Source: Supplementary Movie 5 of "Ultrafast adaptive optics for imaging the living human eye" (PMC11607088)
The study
Adaptive optics (AO) measures the optical aberrations of the eye and cancels them with a deformable mirror, so that single retinal cells can be imaged. The authors built a faster AO system and tested it in conditions likely to be met in the clinic.

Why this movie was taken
Nystagmus (involuntary, rhythmic eye movement) is one of those conditions. The subject is a 26-year-old man with congenital nystagmus associated with albinism, looking at a fixation target. Both panels show the cone photoreceptor mosaic, imaged face-on by AO optical coherence tomography using 790 nm light reflected from the retina; there is no dye or label. Left: conventional AO, imitated by slowing the system to 10 mirror updates per second. Right: ultrafast AO, 233 updates per second. The panels were recorded with one AO mode or the other. Each recording lasts 5 s at 6.7 volumes per second; the printed number is the frame count. The fast scan direction is horizontal. Field of view 1.3° by 1°; scale bars 50 µm.

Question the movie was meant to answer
How does the speed of AO correction affect images of the cone mosaic in an eye with nystagmus?

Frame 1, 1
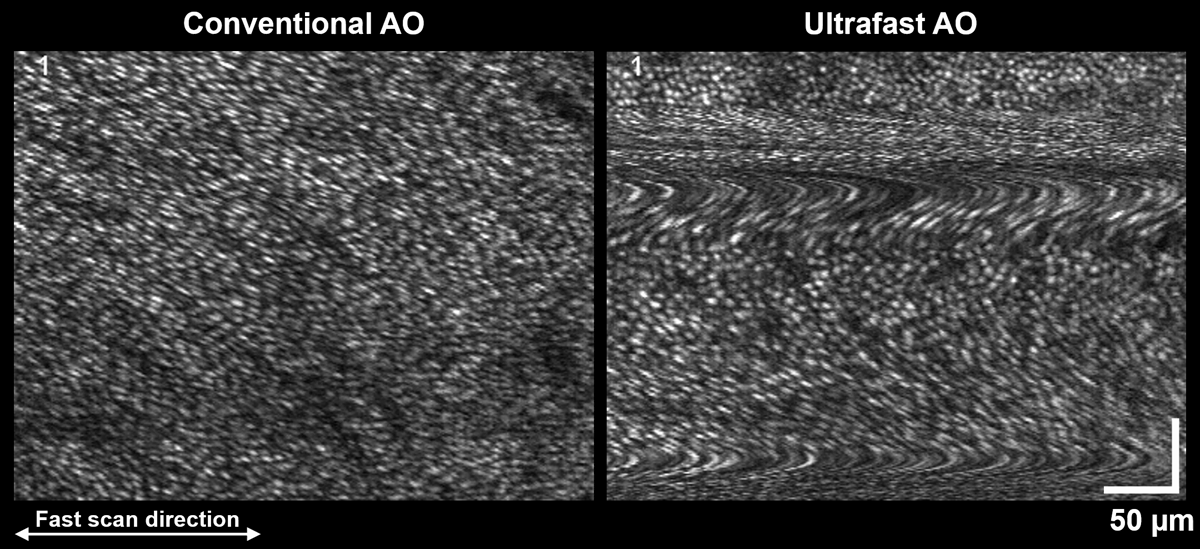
Each bright spot in this retina is most likely a single cone, which guides light along its length and reflects 790 nm light from the ends of its outer segment. The cones stay fixed in their mosaic while the extraocular muscles, driven by unstable ocular motor control, swing the whole eye. In albinism, nystagmus usually accompanies an underdeveloped fovea and misrouted optic nerve fibres. As the eye turns, its pupil and optics shift relative to the deformable mirror, so the aberrations change. The test is whether updating every 4 ms rather than every 100 ms keeps the cones resolved.

Each volume takes about 150 ms and is built line by line, so its vertical axis also records eye motion over time. In the conventional recording, cones are slanted in nearly the same direction throughout, suggesting a fairly steady drift, perhaps a slow phase. In the ultrafast recording, round, separate cones mark quieter moments, while flattened rows and hooked streaks mark rapid movement and reversals of horizontal direction. These shapes are motion distortion, not abnormal cells; AO corrects blur, not displacement. Cones remain resolvable in both, although contrast sags in the lower part of the conventional volume and partly recovers along one scan line near 129 ms, possibly a mirror update. The two recordings caught different eye movements, so this frame alone cannot rank them.

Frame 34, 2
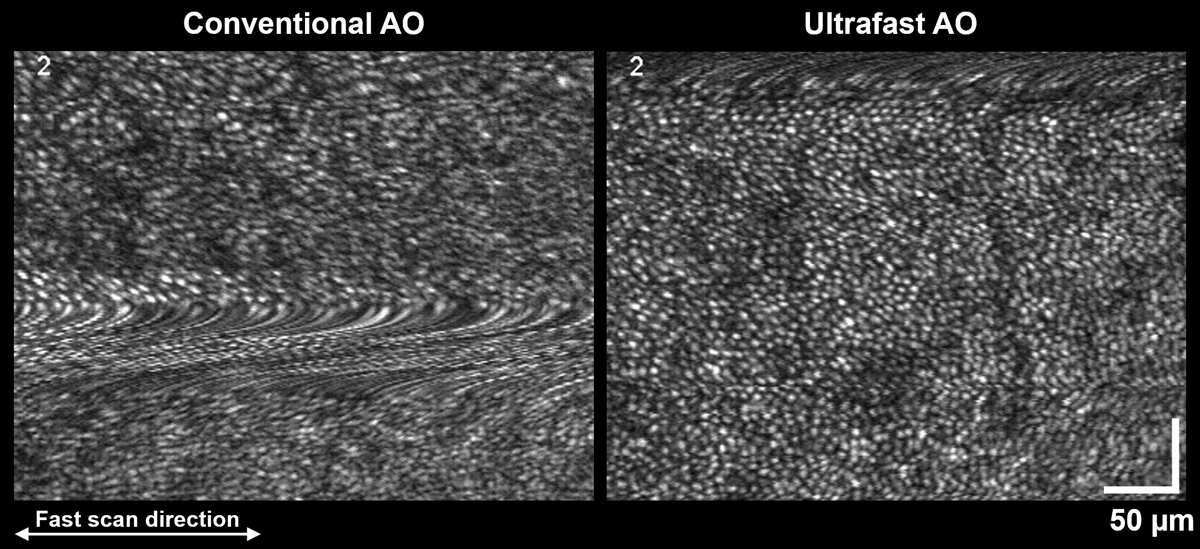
The eye in the conventional recording drifts, then reverses horizontally and moves fast. Its cones slant one way, bend into hooks and flatten into stretched rows for roughly 30 ms of the 150 ms volume, if lines run from top to bottom. This resembles a slow phase followed by a quick phase of jerk nystagmus, although one volume cannot establish the waveform.

Cones above and below this event are dim and merge into blotches despite only modest shear, so residual aberration is a better explanation than motion. They sharpen abruptly just before the reversal and blur again after the rapid movement. At one update per 100 ms, a mirror refresh may have briefly matched the optics before the pupil moved on; a chance match with an outdated correction would look similar.

In the ultrafast recording, the eye leaves a brief fast movement and steadies. Round, separate cones now fill most of the volume, with contrast fairly even, as expected if correction keeps pace, though this calmer interval is also an easier test.

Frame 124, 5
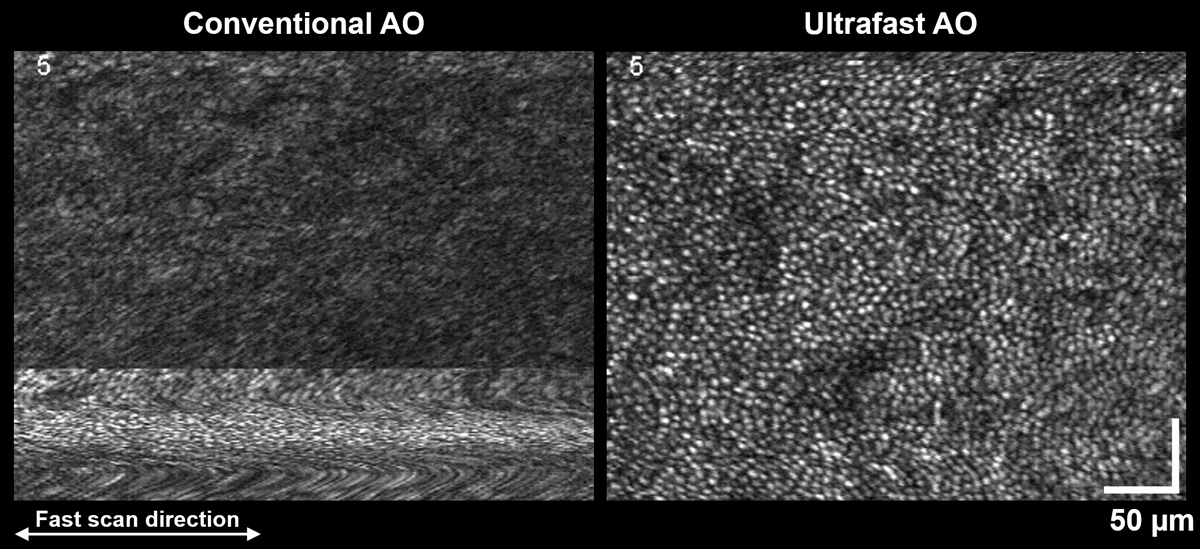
The eye in the conventional recording kept swinging, and its cones resolved only part of the time: they sharpened partway through one volume, stayed distinct until a horizontal reversal and fast movement, then faded. Now they are dim and smeared until about 105 ms into the volume, when reflectance jumps along a single scan line. Cones cannot brighten that way, and gradual pupil drift or tear-film change would not leave so straight an edge. A mirror update replacing an outdated correction is the likely cause, strengthening the earlier guess. The gain comes just before a fast movement and weakens within tens of milliseconds. This movement runs opposite to the two earlier fast ones, and the drift leading into it is reversed too, so the eye does not always beat the same way.

In the ultrafast recording, the eye passed through strong drift and a reversal, which sheared the cones into streaks, and then steadied. Cones are now round and separate nearly throughout. Two dim patches seen earlier reappear close to their former places, so gaze probably returned to nearly the same retina, perhaps in a foveation period. This calm still favours the ultrafast panel.

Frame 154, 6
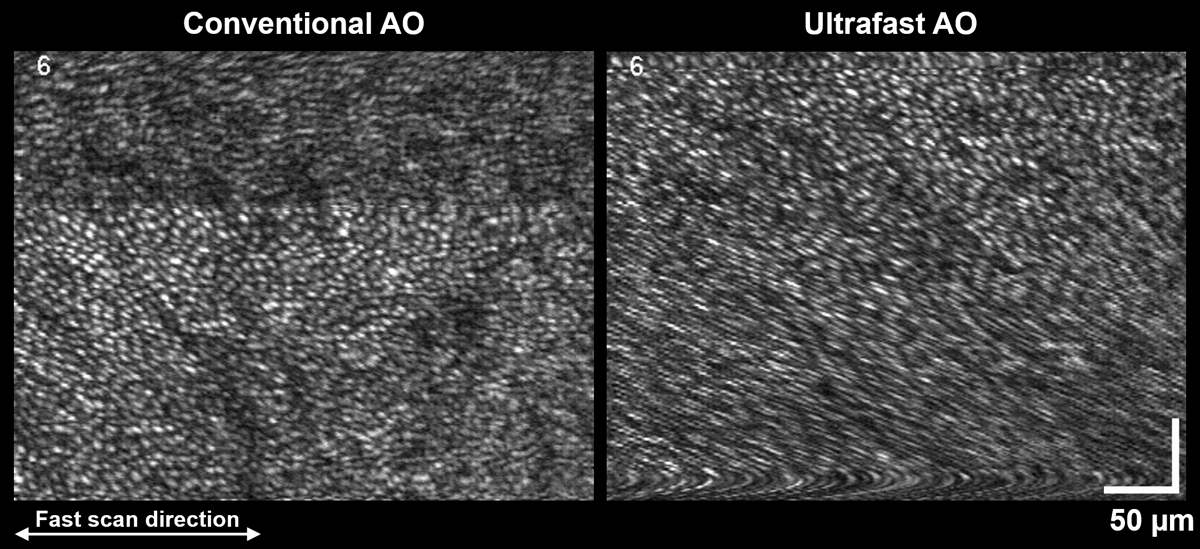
The eye in the conventional recording has slowed, and its cones come into focus about 52 ms into the volume, again along a single scan line. That is roughly 97 ms after the last such jump, ignoring scanner flyback, which matches the 100 ms update interval and makes a mirror refresh very likely. Above the line the cones are blurred under the outdated correction; below it they are separate and only moderately slanted. They lose some contrast but stay resolvable to the end of the volume, so one correction seems to last longer when the pupil moves slowly.

In the ultrafast recording, the eye leaves its calm interval and accelerates: cones go from nearly round to increasingly flat, slanted streaks, then hook as direction reverses near 140 ms. Accelerating slow phases are typical of infantile nystagmus, so this is probably one. The streaks stay narrow and distinct without a refresh-like step, suggesting that correction follows the moving optics while shear remains. Here the ultrafast system faces the harder motion.

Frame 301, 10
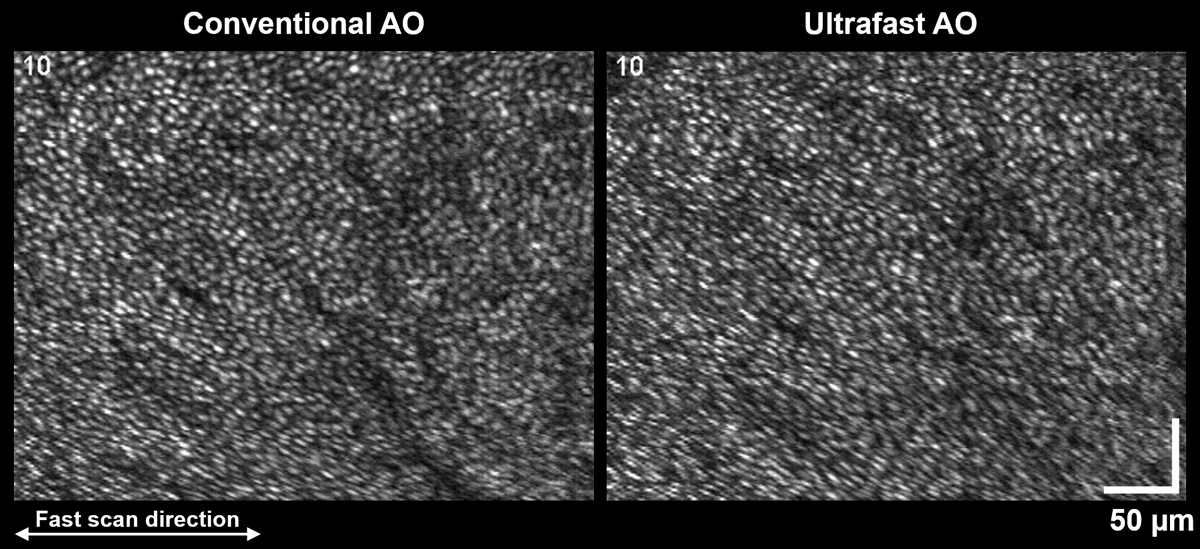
The eye in the ultrafast recording has now repeated one cycle: slow acceleration, a fast reversal of about 35 ms, then steadying and renewed acceleration. Reversals fell about 310 ms apart, roughly 3 Hz, which supports jerk nystagmus with accelerating slow phases. Cones were round soon after each fast movement, where foveation periods usually fall. They stayed separate whenever shear was modest, without refresh steps.

In the conventional recording, two fast movements about 170 ms apart, in opposite directions, outran the mirror. The drift between them was reversed as well, so the beat direction changed briefly. Cones faded after the first movement, and a refresh shortly afterward made them no sharper, perhaps because it used wavefronts measured during the movement. Another refresh brought them back just before the second movement, which blurred them again. A later one restored round, crisp cones as the eye slowed. The next, about 28 ms into the current volume, barely changes contrast, so the optics had hardly moved. Cones now remain resolved as they slant with growing drift.

Both eye movements are now moderate, and the panels look comparable: slow correction suffices when the eye is nearly still.

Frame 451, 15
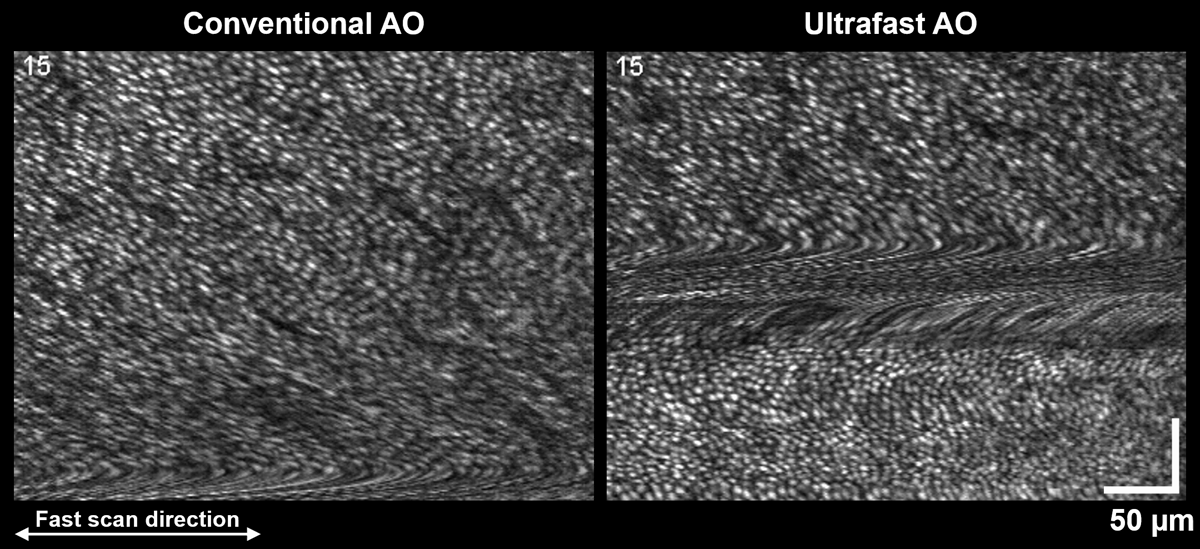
The eye makes similar fast movements in both recordings, but only in the ultrafast one do the cones regain focus as it slows. In this volume its cones slant, hook at a reversal near 67 ms and flatten for about 30 ms. Their contrast drops by nearly half during the fastest part and stays low for about 25 ms, then returns along one straight line near 99 ms, where they become round and separate. Even the fast loop therefore lags a quick phase, probably because the optics briefly outrun it or the wavefront reading fails.

In the conventional recording, two earlier fast movements were each followed by an abrupt dimming along one scan line. Cones stayed blurred for about 97 to 100 ms, until the next abrupt step restored round, crisp cells. The mirror therefore made focus worse, probably by applying wavefronts measured mid-movement, as suspected before. The slowing eye, possibly in a foveation period, offered calm cones that the outdated correction wasted. Now those cones are resolved but sheared, and they fade as the eye drifts faster toward another reversal near 140 ms.

Reversals over these volumes came roughly 260 to 400 ms apart across both recordings, so this jerk nystagmus is less regular than the earlier 310 ms estimate implied.

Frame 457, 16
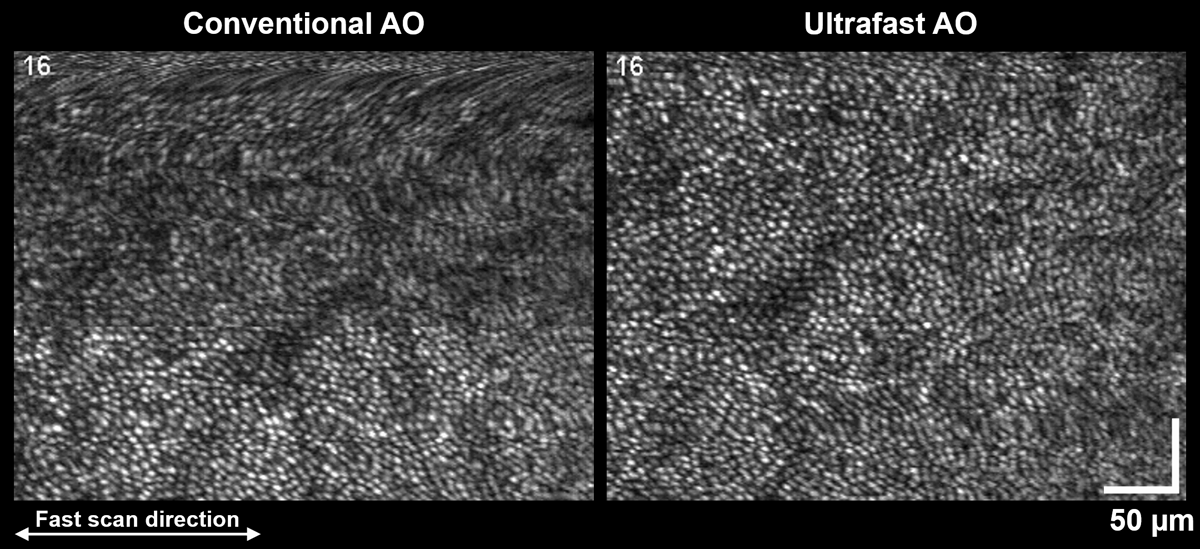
The eye finishes its fast movement and steadies in the conventional recording, but the cones regain focus only when the mirror catches up. The streaked cones straighten within about 30 ms, apart from a slight later wobble, yet they stay dim and poorly separated for roughly another 60 ms. Contrast recovers a little as the eye settles, then jumps along one scan line near 92 ms, leaving crisp, nearly round cones. Motion cannot explain the blur, since shear is small on both sides of that line. The old correction was probably set around the reversal, before the pupil reached its new position; no abrupt dimming is visible this time.

In the ultrafast recording, the eye stays slow for the whole volume, extending its calm to roughly 200 ms, probably a foveation period. Cones are separate almost throughout, slanting slightly near the end as drift resumes. A similar oblique dim patch in both recordings hints at overlapping retina, making this a fairer comparison.

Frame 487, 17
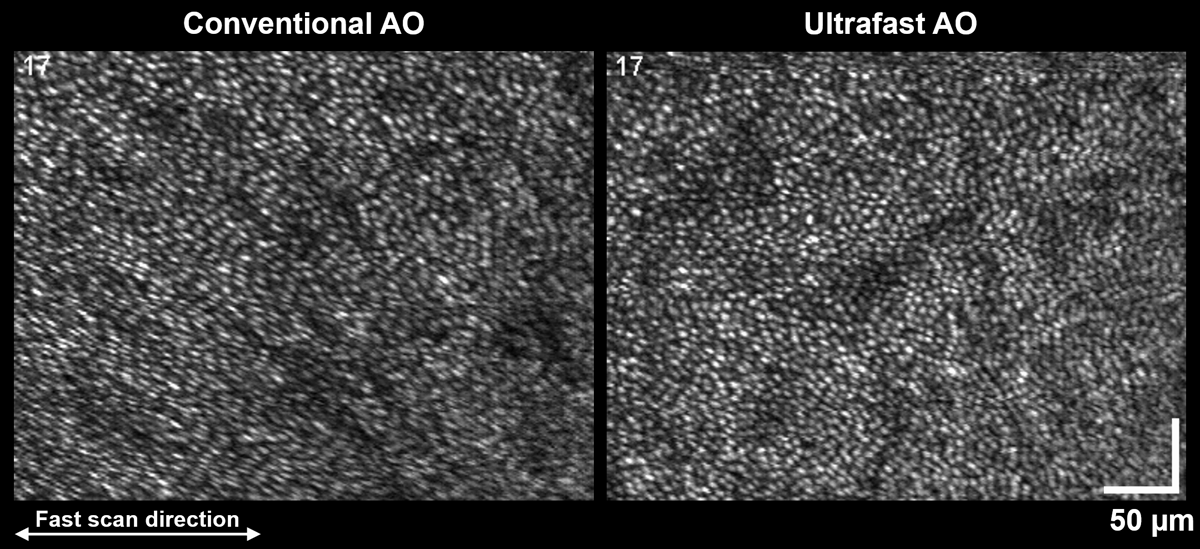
The eye in the conventional recording has left its calm interval and begun another slow phase. Its cones slant a little at first, then ever more steeply in the same direction without hooking, so drift speeds up through the volume, as in earlier cycles. Cones stay separate for most of it. A mirror refresh was due about 40 ms in, but no step appears, probably because the optics had barely changed. Contrast later falls, mostly toward the lower right. Residual aberration may contribute, but darker retina entering the field could also explain a loss this uneven.

In the ultrafast recording, the eye extends its calm to roughly 350 ms, with no quick phase, and cones are round and separate throughout. The oblique dim patch and a second one have both shifted by about 66 µm, roughly 0.2°, since the last volume. The shift is nearly the same from the start of the scan to its end, so one slow, steady drift of about 1.5° per second accounts for it. In other work, image motion below about 3° per second leaves normal acuity unharmed and has been used to define foveation periods [PMC6797654], so this calm still fits one. This recording again has the easier motion.

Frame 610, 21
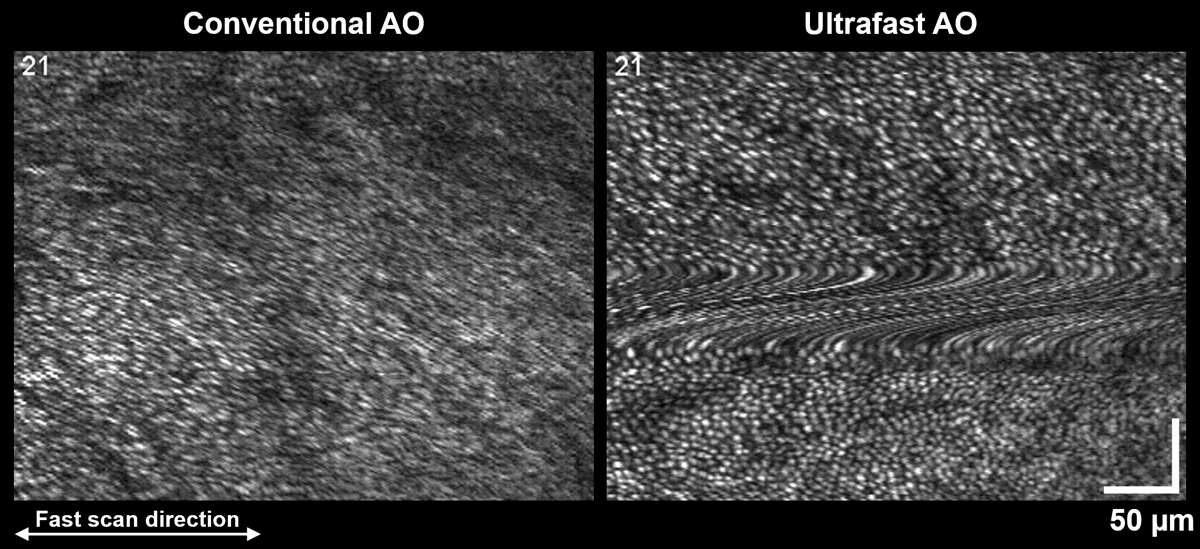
The eye makes a short quick phase in the ultrafast recording, and the cones refocus almost at once. They slant with the drift, hook near 72 ms, streak for about 30 ms, then become round and separate, with only a brief dimmer band. Two earlier reversals in this interval ended the same way. The three fell about 300 and then 155 ms apart, so the rhythm varies even more than it did by clock 15.

In the conventional recording, cones blurred during a fast movement and stayed blurred for about 150 ms, although a refresh was probably due in between. A step then restored round cones. Fainter steps about 97 ms apart followed, one sharpening the cones just before the next reversal, which blurred them again.

Those cones start this volume dim and are streaked by strong drift. They recover gradually and unevenly until about 95 ms, then fade again as the drift continues, without a clear step. The moving pupil may have come to match an old correction and then passed it; brighter retina crossing the field could contribute.

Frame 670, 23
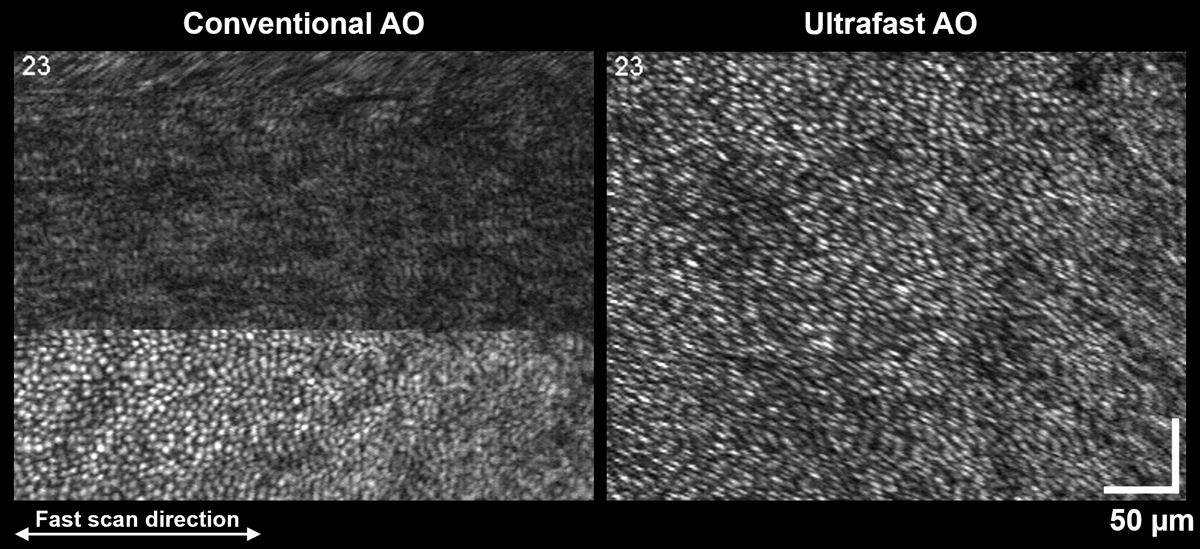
The eye in the conventional recording passes through another slow phase and quick phase, and its cones lose focus just when the eye offers a steady view. In the previous volume, a refresh about 52 ms in restored separate cones, which slanted increasingly as drift accelerated and hooked at a reversal near 130 ms. The fast movement fades about 14 ms into the current volume. Its cones then straighten but stay dim and blurred until another step near 92 ms reveals crisp, round cells. The two steps are about 190 ms apart, nearly twice the update interval, so the refresh between them probably fell during the fast movement, hidden near the volume boundary. This supports the idea that wavefronts measured mid-movement gave a poor correction.

In the ultrafast recording, the eye held nearly still for a volume, probably a foveation period, and now drifts again. The cones slant more as the volume proceeds but stay separate, without steps; with no quick phase here, this is the easier test.

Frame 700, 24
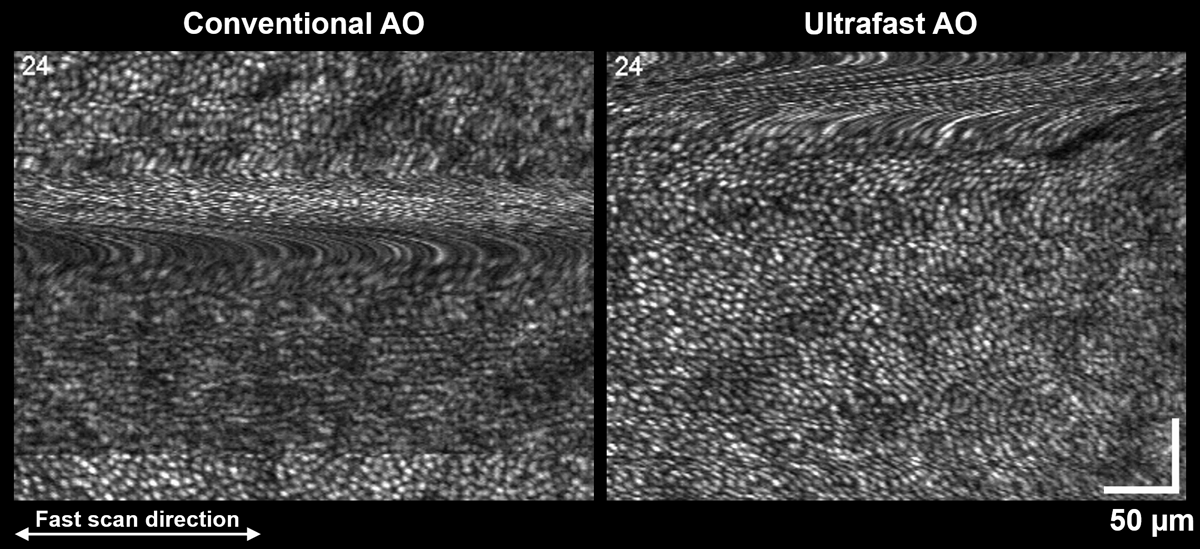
The eye makes a fast movement in both recordings, and again only the ultrafast cones regain focus as soon as it settles. They hook at the start of the volume, streak, curve once more near 24 ms, then become separate by about 37 ms and stay so, with no dark interval.

In the conventional recording, cones begin nearly round and resolved. They flatten from about 42 ms but remain narrow and bright, dimming only near 58 ms as the movement slows, and hook near 67 ms. Shear falls by about 80 ms, yet they stay blurred until a step near 135 ms restores them. That step comes about 193 ms after the last, so an unseen refresh probably fell near 39 ms, as the movement began. That correction worked briefly, then probably failed as the pupil shifted. Wavefronts measured mid-movement are thus not required: a correction set just before the movement also becomes outdated.

The conventional movement runs opposite to this recording's usual quick phases and is probably faster than the ultrafast one, so the comparison is closer than in the last frame but not even.

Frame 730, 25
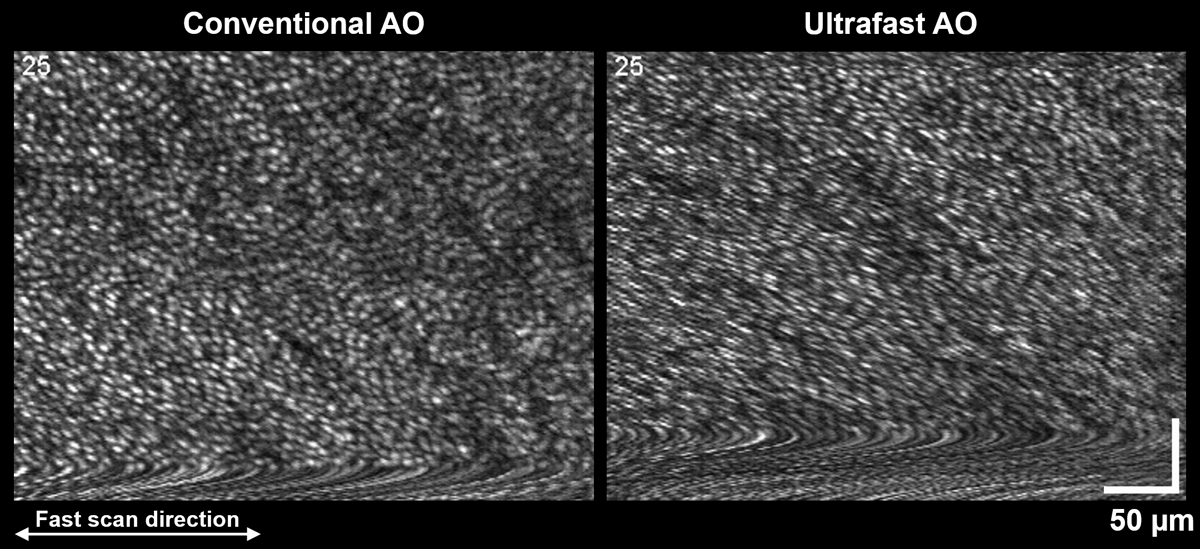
The eye goes through a slow phase in both recordings and starts a quick phase near the end of the volume. In the ultrafast recording the cones are already slanted at the start, lean further as drift accelerates, hook near 129 ms and flatten. They stay narrow and separate until the hook, without a step, so shear distorts them more than blur does.

In the conventional recording the eye drifts more slowly, and the cones stay resolved with increasing slant until a reversal near 139 ms. The correction set late in the previous volume, after the eye had settled, therefore served well. Cones sharpen modestly near 80 ms, most clearly toward the left, close to the 82 ms expected for the next refresh. This was probably a small correction for gradual drift, although the uneven gain could partly reflect brighter retina.

Slow correction again copes with moderate drift. The ultrafast recording has the harder motion here, but neither volume shows recovery from its new quick phase.

